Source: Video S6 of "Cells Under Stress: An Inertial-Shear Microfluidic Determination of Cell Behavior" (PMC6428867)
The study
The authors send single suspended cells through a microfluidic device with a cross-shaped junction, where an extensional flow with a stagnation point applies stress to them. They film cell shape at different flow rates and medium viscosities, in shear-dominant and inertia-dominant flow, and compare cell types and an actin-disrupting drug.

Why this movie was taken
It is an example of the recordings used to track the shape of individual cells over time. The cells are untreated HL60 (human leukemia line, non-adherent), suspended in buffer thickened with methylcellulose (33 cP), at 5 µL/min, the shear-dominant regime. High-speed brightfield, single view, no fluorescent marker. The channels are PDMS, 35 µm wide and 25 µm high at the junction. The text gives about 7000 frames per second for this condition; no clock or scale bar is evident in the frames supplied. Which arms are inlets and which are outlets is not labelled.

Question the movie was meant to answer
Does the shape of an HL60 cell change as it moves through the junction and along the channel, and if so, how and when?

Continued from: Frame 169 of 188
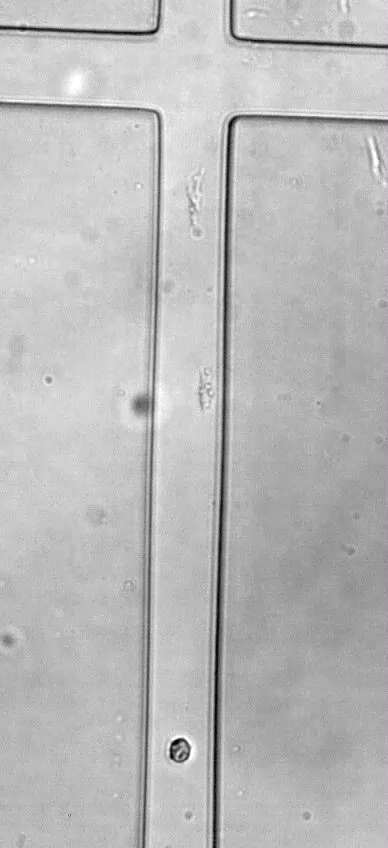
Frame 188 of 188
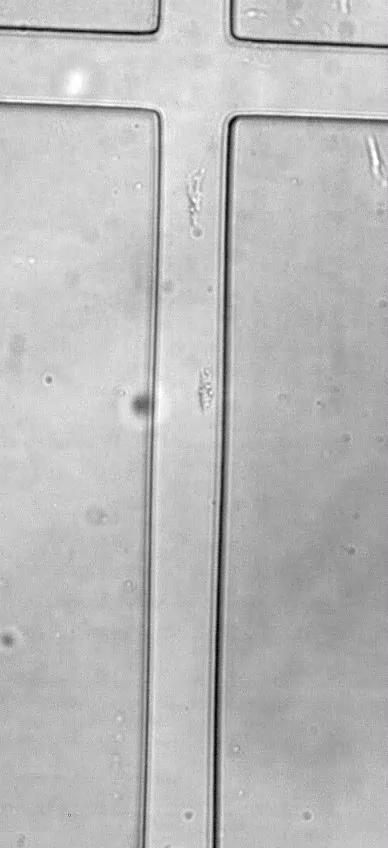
The HL60 cell is carried out of view along the outlet in its recovered shape. It is an oval of about 10 by 12 µm when last whole, and it covers about 38 µm in 13 frames (nominally 1.9 ms) at about 2.9–3.0 µm per frame. Its outline reaches the edge of view at frames 183–184, and the channel is empty at the end, with no moving fragment left behind; the small round mark it uncovers stays put.

Shape therefore changed at the junction and then changed back. A mildly oval cell (aspect ratio 1.20) was stretched to 1.32 as opposing streams braked it and drew it out, began to recoil as its acceleration faded, and was back near 1.19 within about 50–55 frames of the peak. This fits cortex, cytoplasm and nucleus acting together as a soft, viscously damped elastic body. What did not reset was orientation: the junction turned the long axis toward the outlet, and slow rotation then carried it about 10° past. One cell cannot show how typical this is.

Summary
An HL60 cell resists flow through its actin cortex, cytoplasm and nucleus, while opposing streams compress it along the inflow axis and stretch it along the outflow. Times assume 7000 frames per second, which the expected flow speed puts in doubt.

One mildly oval cell, about 10 by 12 µm (aspect ratio 1.20, long axis some 25° from the outflow direction), rode the midline of a side arm unchanged to the mouth of the cross by frame 30 (4 ms). Braked near the stagnation point, it reached 1.31 by frame 54 (8 ms) and peaked at 1.32, about 9.5 by 12.5 µm, around frames 56–60, while its long axis swung toward the outflow. A fluid element would have lengthened at least threefold, so the cell yielded only slightly. As it accelerated into the long outlet it began to recoil: 1.24 by about frame 75 (11 ms), 1.20 by frame 100 and 1.19 by frame 115 (16 ms). It then kept its resting oval at steady speed, turning slowly, until it reached the edge of view at frames 183–184 (26 ms), without visible blebbing. A smaller body crossed around frame 83 and left by the short outlet.

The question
Yes, this cell's shape changed, and it recovered. The stretch began at the mouth of the cross around frame 30, peaked around frames 56–60, just as the cell started down the outlet, and was mostly lost by frame 85–100. An exponential fitted to the decline gives a relaxation time of about 22–24 frames, nominally 3.3 ms, close to the mean of 3.5 ms for HL60 cells at the same flow rate and viscosity (PMC7039955). The overlap with a fixed mark makes frames 73–87 less reliable, but values on both sides agree.

The timing and direction are clear. The change itself is small, about 10% in aspect ratio, and a single view cannot show the cell's third dimension. One cell cannot represent the population.

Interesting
1. The cell was oval before it was stretched and returned to the same oval afterwards. Its aspect ratio stayed constant while its long axis turned across the flow, unlike cells held elongated by shear, whose axis keeps a steady angle (PMC9576269). The resting oval is therefore probably intrinsic. I am fairly confident. Imaging the same cell at rest, before and after, would test it.

2. The cell's internal pattern changed during the stretch (about frames 32–56), then held from about frame 93 while turning slowly with the outline, by roughly 12–18°, until it left. Its contents probably move as one soft solid in the outlet; the change in the junction could be internal rearrangement or a roll out of the plane. I am moderately confident. Labelling the nucleus and membrane would separate these.

3. The smaller body, about 7 by 8 µm, showed no stretch beyond its scatter through the junction (around frames 78–93). It could be a stiffer apoptotic cell, a fragment or debris, or simply too small to show strain, and it took a different path. My confidence in its identity is low. Viability, annexin V and DNA staining, with size-matched comparisons, would test it.

